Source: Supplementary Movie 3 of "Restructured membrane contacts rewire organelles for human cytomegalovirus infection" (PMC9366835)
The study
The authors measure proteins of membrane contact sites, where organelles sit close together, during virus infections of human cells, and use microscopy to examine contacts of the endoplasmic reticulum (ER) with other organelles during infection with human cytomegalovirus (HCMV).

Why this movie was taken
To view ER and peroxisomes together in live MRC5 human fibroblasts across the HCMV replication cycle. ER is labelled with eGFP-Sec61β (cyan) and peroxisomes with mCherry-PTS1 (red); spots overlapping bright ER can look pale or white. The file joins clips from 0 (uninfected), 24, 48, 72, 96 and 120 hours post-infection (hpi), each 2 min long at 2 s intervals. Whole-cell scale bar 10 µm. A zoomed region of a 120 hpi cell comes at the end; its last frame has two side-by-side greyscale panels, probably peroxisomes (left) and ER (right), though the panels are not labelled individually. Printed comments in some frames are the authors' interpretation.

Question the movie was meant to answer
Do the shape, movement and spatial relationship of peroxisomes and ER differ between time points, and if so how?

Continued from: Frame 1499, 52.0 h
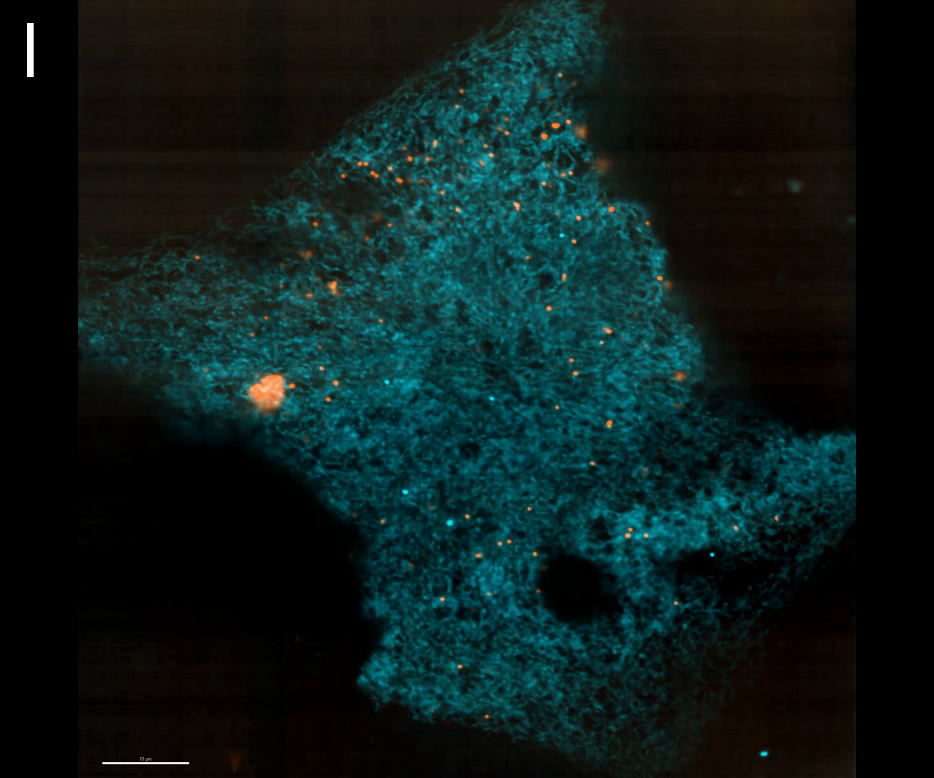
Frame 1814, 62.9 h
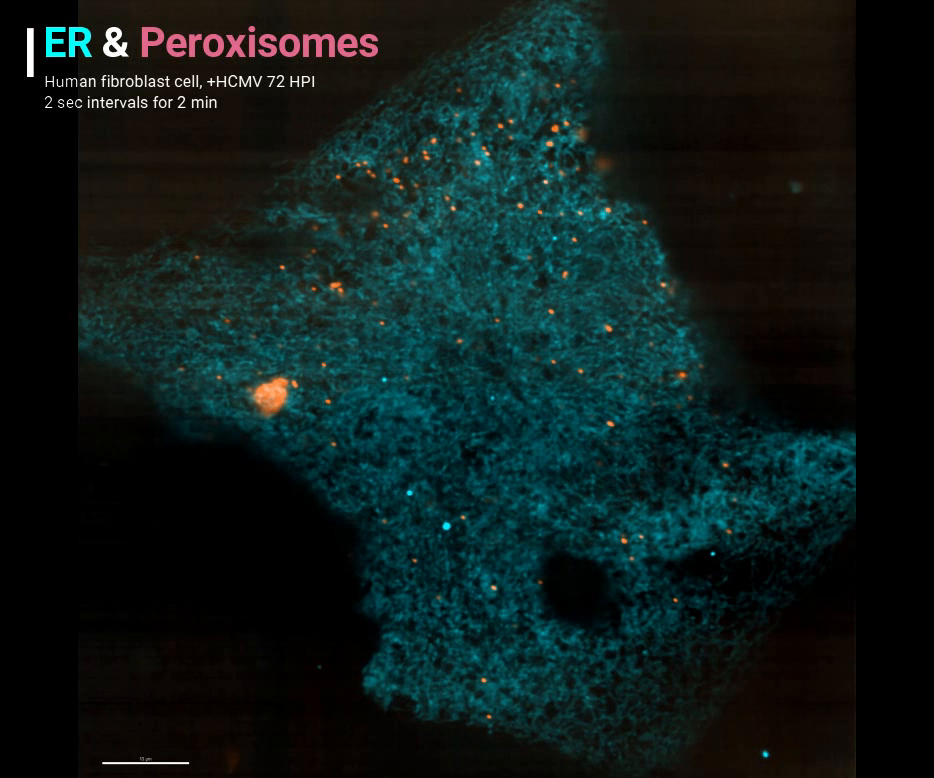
At 72 hpi, now confirmed by the caption, the fibroblast still combines anchored and mobile peroxisomes within this clip of at most two minutes. Several peroxisomes in the central cytoplasm and along the cell margin stay within about 1 µm while the surrounding ER mesh is redrawn, as tethering or crowding would allow. Three beside the dense ER strip stay grouped but change their spacing. Infection has therefore not visibly frozen the peroxisomes or drawn them into long tubules.

A row of about four near the round void breaks up over the early part of the clip: two neighbours move together and briefly meet, while another shifts away, and these then blur. One at the void's edge stays longer, dimming later. Local movement loosened the row, and leaving the focal plane probably hid its members, since a compact Sec61β-rich spot nearby also fades and returns. Lost peroxisomes therefore cannot be counted as removed.

The PTS1-rich mass changes its outline slightly but neither disperses nor visibly gains peroxisomes, unlike the loose 48 hpi groups. That favours a stable aggregate or lysosomal material, though tightly packed peroxisomes remain possible. The void also persists, still unidentified.

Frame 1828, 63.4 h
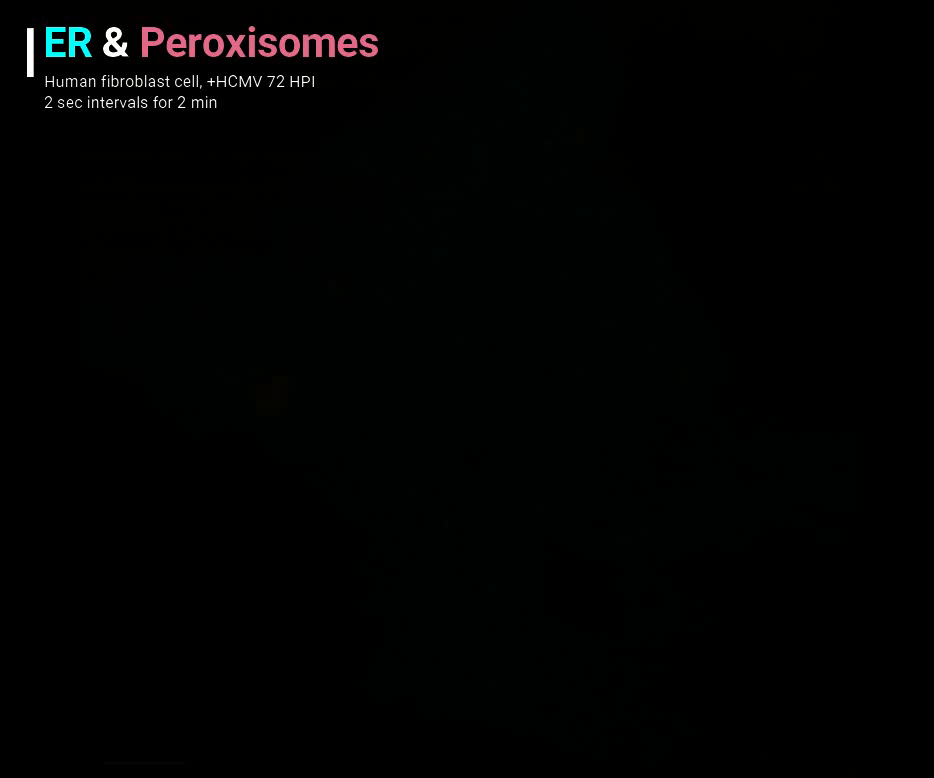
At 72 hpi, the fibroblast keeps most of its peroxisomes in place to the end of the clip while fine ER strands around them are still being redrawn. This again suggests tethering or crowding, with no sign of a sudden change in transport. Local rearrangement continues: a tight group above the PTS1-rich mass spreads into a short row, and the three peroxisomes beside the dense ER strip change their spacing again, so these groups are probably loose associations of separate organelles.

One oval peroxisome near the right margin of the central cytoplasm now looks like a close pair. It had already shown two lobes seconds earlier before appearing oval, so a pair turning in place is likelier than a new division.

The PTS1-rich mass and the round void persist, still unidentified. The final darkness is the movie's fade-out, not loss of either organelle, so it adds nothing about later infection.

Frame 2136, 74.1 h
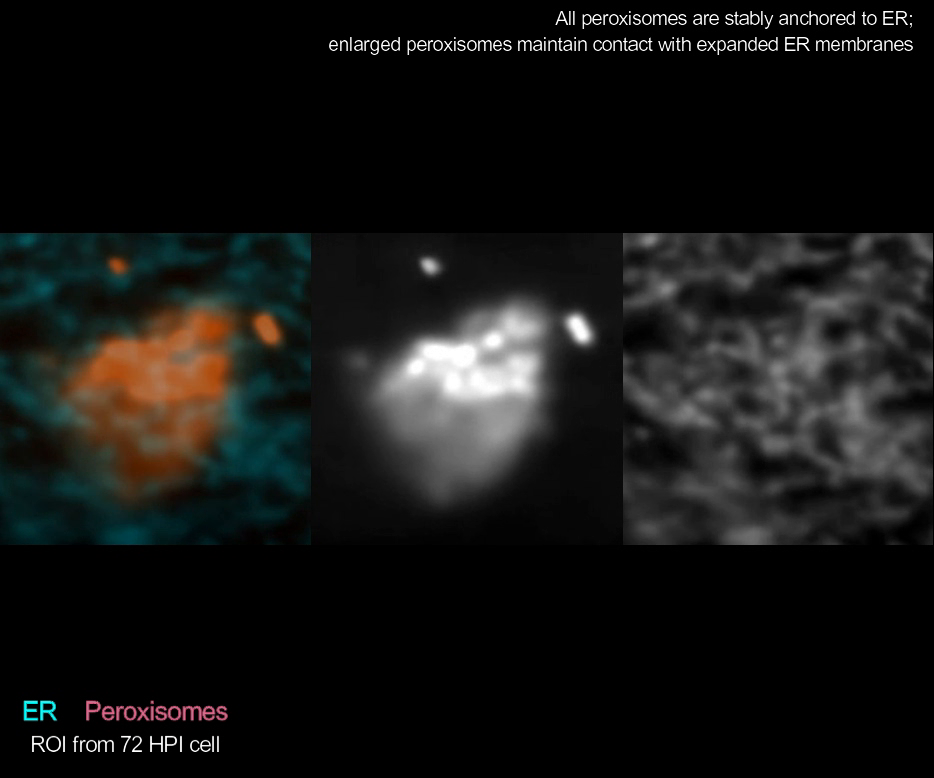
At 72 hpi, the PTS1-rich mass behaves as a packed group of separate bodies held in one place, which revises the earlier preference for a stable aggregate or lysosomal material. Its upper part resolves into round and oval bodies, many about peroxisome-sized, that keep rearranging, while the whole mass barely moves. The smooth lower part persists and could be out-of-focus peroxisomes, one greatly enlarged peroxisome, or marker-filled material in a lysosome.

ER strands keep remodelling around and across the mass, so contact between them is plausible, but ER may simply lie above or below it. The authors' "enlarged peroxisomes" and "expanded ER membranes" are therefore not separately resolved here.

The neighbouring peroxisome stays beside the mass, turning and changing from oval to a rod about 1 µm long. It briefly looks two-lobed without separating, so this could be elongation or a close pair. Smaller peroxisomes nearby fade or sharpen, probably through focus, so "all stably anchored" goes further than this clip shows.

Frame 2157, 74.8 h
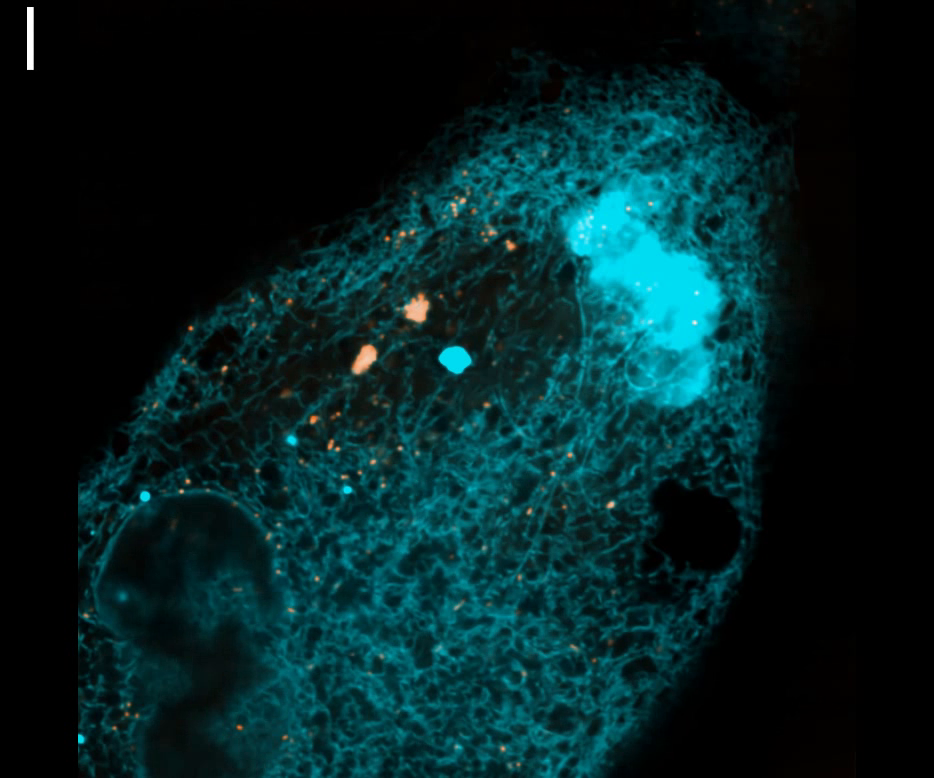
In the last moments of the 72 hpi close-up, the rod-shaped peroxisome swings round without leaving the side of the packed mass. It stays in one piece, so it is still either one elongated peroxisome or a close pair that moves together. Pivoting in place fits a local tether, though crowding could also hold it.

The next fibroblast, probably 96 hpi by clip order but unlabelled, has a much less even ER. Sec61β fills a patch probably about 18 µm long, far larger than those at 24 hpi, while a fine tubular mesh persists elsewhere. This clip prints no scale bar, so its sizes assume that its later close-up spans 7 µm, as those at 48 and 72 hpi do. The patch could be proliferated, tightly packed ER or accumulated marker. A neighbouring ER-poor region could be the viral assembly compartment, or another nucleus outside this plane.

Most peroxisomes remain small and separate, some grouped at the ER-poor region's border and a few slightly elongated. Two PTS1-rich bodies, each about 2.5 µm long, recall the 72 hpi mass but are roughly half as wide. That recurrence makes a link to late infection more plausible, but not established. Movement cannot yet be judged.

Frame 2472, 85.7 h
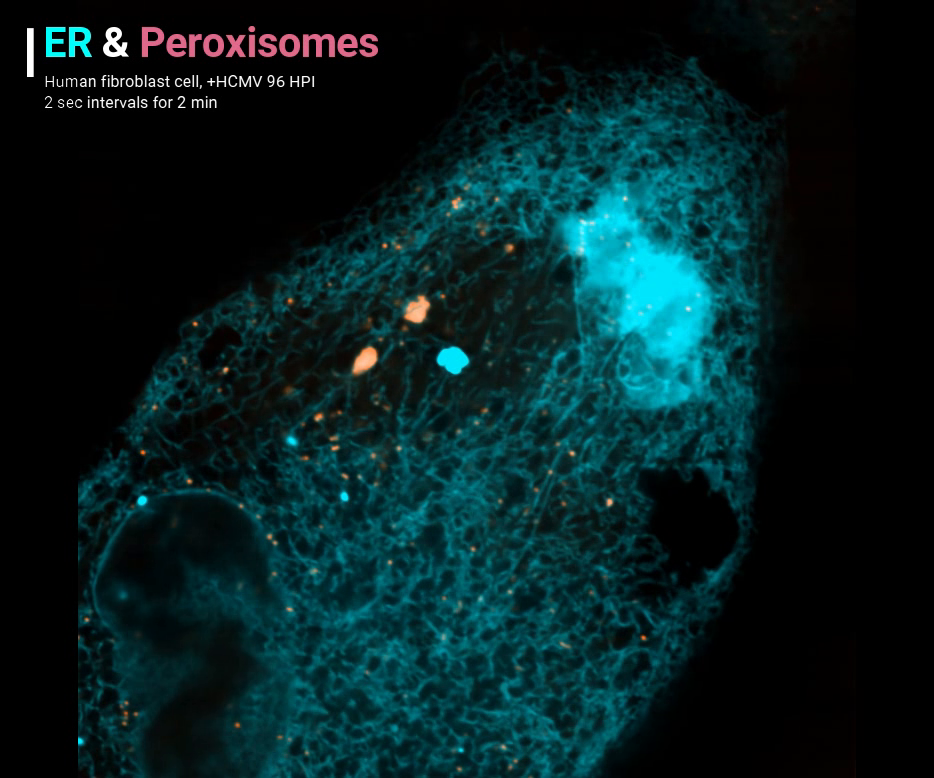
At 96 hpi, now confirmed by the caption, the fibroblast holds its large ER patch and PTS1-rich bodies in place while finer ER and small peroxisomes rearrange within two minutes. The patch changes outline and its saturated area shrinks by about a fifth. The rest of the ER dims by about a tenth, so bleaching probably contributes. Curved Sec61β strands, visible in its lower lobe from early in the clip, keep changing and stay resolved. This favours folded or stacked ER membrane there over a solid marker aggregate, though focus may affect what is seen. Small peroxisomes overlie the patch, but contact is unresolved.

The two PTS1-rich bodies, about 2.4–2.8 µm long, barely move and keep their size. They neither disperse nor clearly exchange peroxisomes with their surroundings, and could be enlarged or packed peroxisomes.

Small peroxisomes at the ER-poor region's upper border become sparser, through dispersal or focus change. ER strands cross that region and no complete nuclear rim appears, so a second nucleus there is less likely. The assembly compartment remains possible, but needs a viral marker.

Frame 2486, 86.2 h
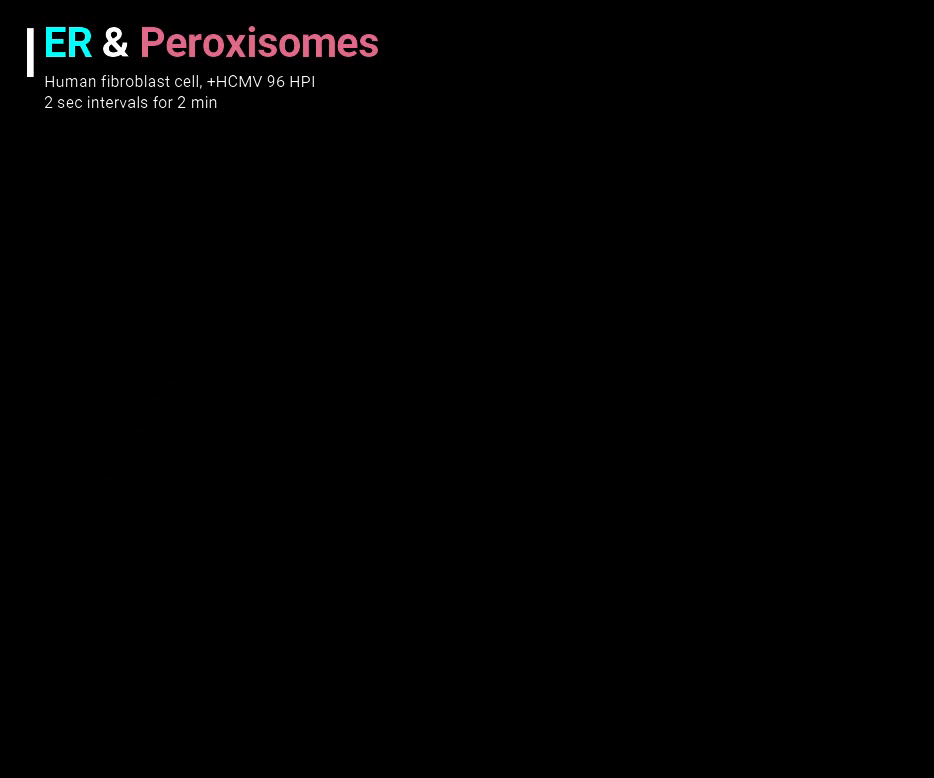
At 96 hpi, small peroxisomes remain mobile over the large ER patch, even as the patch itself holds its place. Just before the clip fades out, a tight row of peroxisomes at the patch's upper edge spreads into a loose group about 2 µm across. Others over its centre appear in new positions, while one near its upper tip stays put. This argues against most being trapped inside a solid mass; they probably move over or between folded ER membranes, although focus changes could account for some of the shifts.

The two PTS1-rich bodies stay put without visibly releasing peroxisomes. A compact Sec61β-rich body nearby, about 2.5 µm wide, also persists; it could be tightly packed ER or aggregated marker.

A clear nuclear envelope lies beside the ER-poor region in this same plane, which argues against that region being a nucleus, though infected cells can have several. In other HCMV-infected cells the assembly compartment sits in the hollow of a kidney-shaped nucleus (PMC3447744). Here a convex nuclear side faces the region, so its identity stays open. The final darkness is only the fade.

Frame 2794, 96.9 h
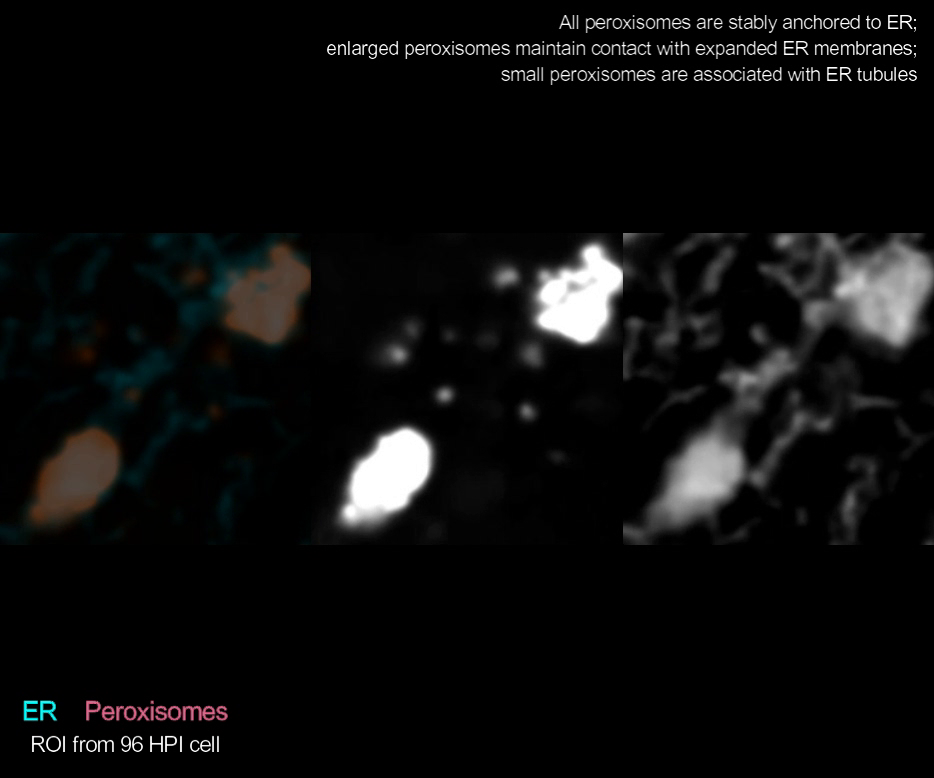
In this 96 hpi close-up, covering at most two minutes, two large PTS1-rich bodies stay in place while the ER around and between them is rebuilt. A long ER tubule breaks up, and the mesh between the bodies is redrawn into a thicker strand that seems to link them, so contact is plausible. The upper body has finger-like lobes whose gaps narrow, with an ER strand crossing a cleft at first. This favours packed or lobed peroxisomes there, whereas the smoother lower one could be a single enlarged peroxisome or a lysosome.

Sec61β signal fills both bodies' outlines, as ER wrapped over them would, but marker bleed-through could mimic this.

A small peroxisome appears beside the lower body, seems to touch it, and is then no longer distinct; separation, focus change or merging could explain this. Two others hardly move, as tethering predicts, but one sits in an ER gap before vanishing, so "all stably anchored" is too strong.

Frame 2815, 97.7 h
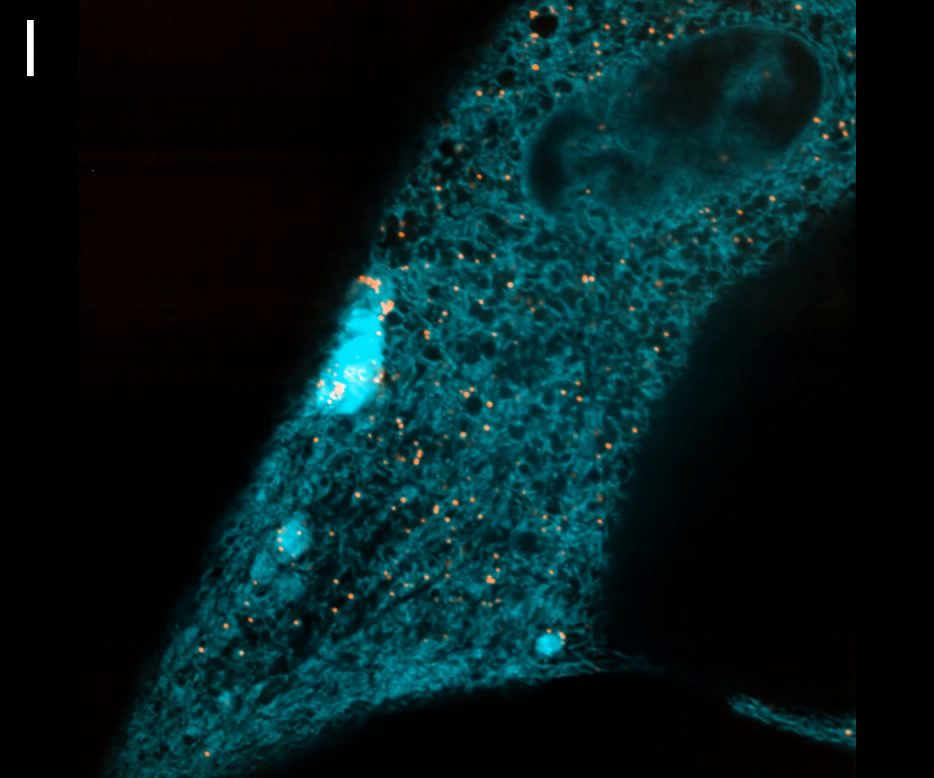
The next fibroblast, probably 120 hpi by clip order but unlabelled, combines dense ER accumulations with peroxisomes that are still mostly small, round and separate. Its ER mesh fills the cytoplasm around a clearly outlined nucleus. At one margin Sec61β fills a patch probably about 12–14 µm long, with rounded ones of about 2–4 µm elsewhere; this clip too prints no scale bar, so the sizes assume a 7 µm close-up. Similar patches now appear in two late cells, which makes a link to late infection more plausible, though marker overexpression could also produce them.

Tight peroxisome groups sit at the patch's tip and within its opposite end, and single ones dot the smaller bodies. Shared tethers could gather them there, but so could crowding or overlap in depth. The groups still resolve into individual peroxisomes and no large PTS1-rich body is visible, so such bodies are not a feature of every late cell.

Small round voids in the ER could be vacuoles, lysosomes or lipid droplets. The brightening is only the movie's fade-in, so movement cannot yet be judged.

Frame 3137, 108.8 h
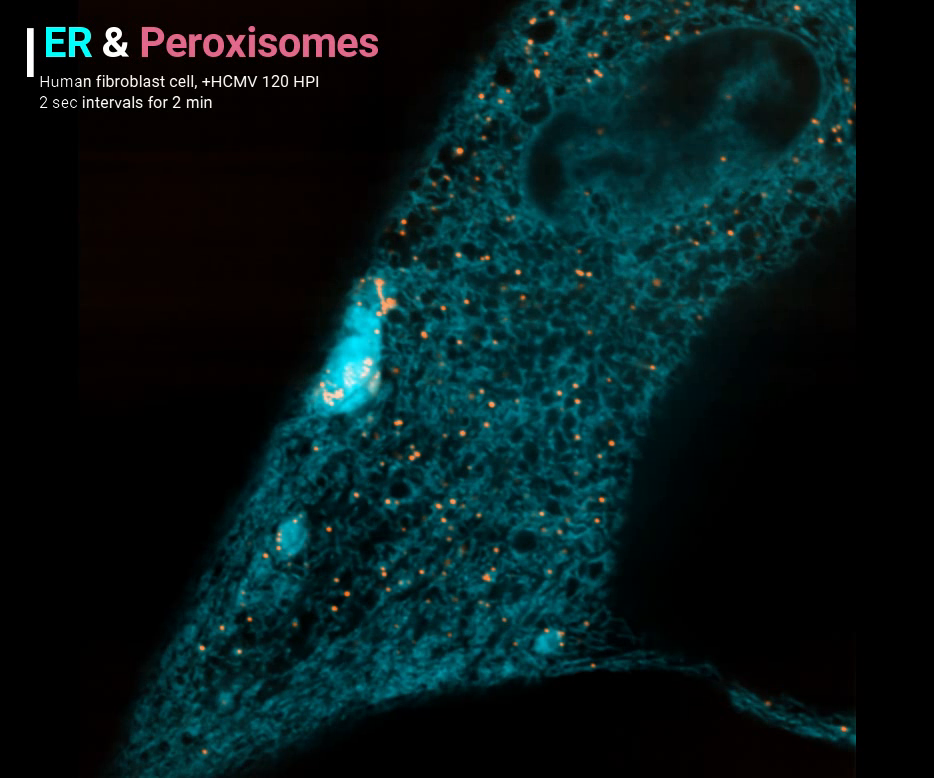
At 120 hpi, now confirmed by the caption, the fibroblast keeps peroxisomes gathered at its marginal ER patch, but they rearrange within two minutes. The patch, about 12 µm long, barely moves. At its tip, a row and a separate cluster about a micrometre apart become linked by a thin chain, part again late in the clip, and rejoin; the chain could be single peroxisomes in line or an elongated one. In its lower end, a compact group gives way to a scattered arc, while a second group beside it sharpens into a mesh of spots mid-clip and then fades, probably through focus. This fits retention at the patch without rigid fixation, though crowding could also hold them. A smooth pale streak beside the patch's edge may be out-of-focus peroxisomes.

Elsewhere, most peroxisomes that can be followed stay within about half a micrometre over 40 s while the ER mesh is redrawn, so anchoring with local remodelling persists.

ER strands come to link the lower cell corner with its thin process, and peroxisomes appear along it. The ER may have extended, but ER strands also appear over part of the nucleus, so focus drift may have revealed this link.

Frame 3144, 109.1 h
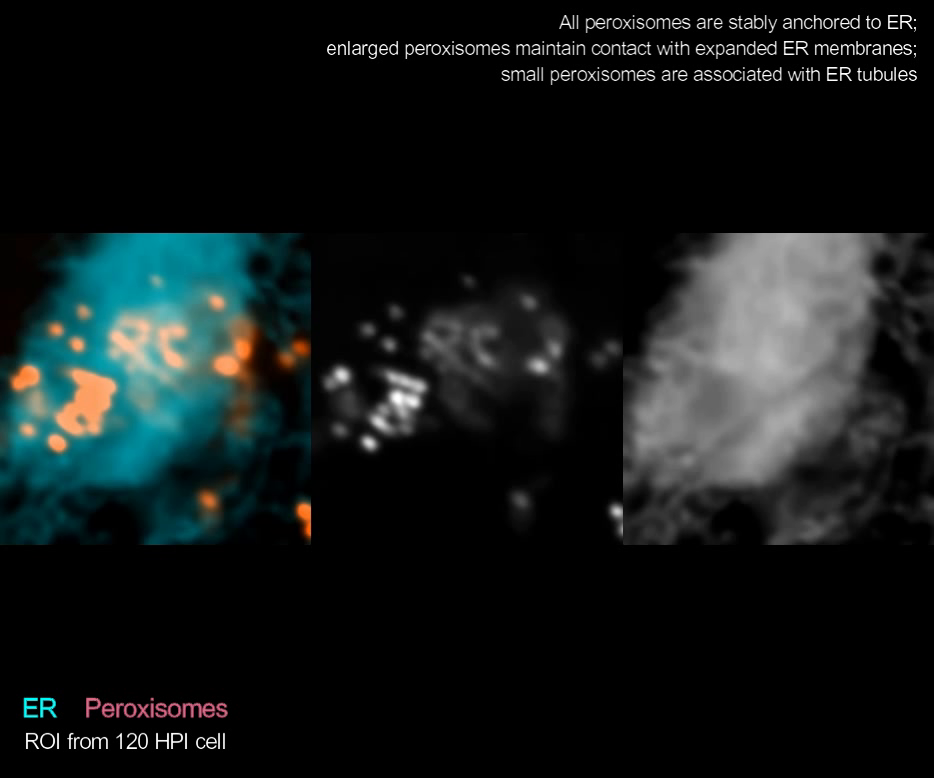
At 120 hpi, the marginal ER patch encloses a mixed group of peroxisomes rather than one giant organelle. The close-up shows the lower end of the same patch and starts the same two minutes again, so it magnifies the earlier arrangement rather than following it. What merges into a solid mass in the combined view separates, with PTS1 alone, into short, parallel, rod-like pieces and round spots. These could be packed or elongated peroxisomes, although movement during scanning could also streak them.

Sec61β is weaker where this cluster sits, so the peroxisomes probably occupy a pocket in the dense ER. PTS1 is nearly absent from the densest ER, which argues against strong marker bleed-through. Nearby, dimmer curved and C-shaped PTS1 strands could be deformed or enlarged peroxisomes, or ones partly out of focus. At the patch's edge lie small spots with a diffuse smear, where the pale streak forms later in the whole-cell view; this supports out-of-focus peroxisomes.

Small peroxisomes lie on the patch and beside peripheral ER tubules. Contact is plausible, but the authors' "stably anchored" needs the rest of this view.

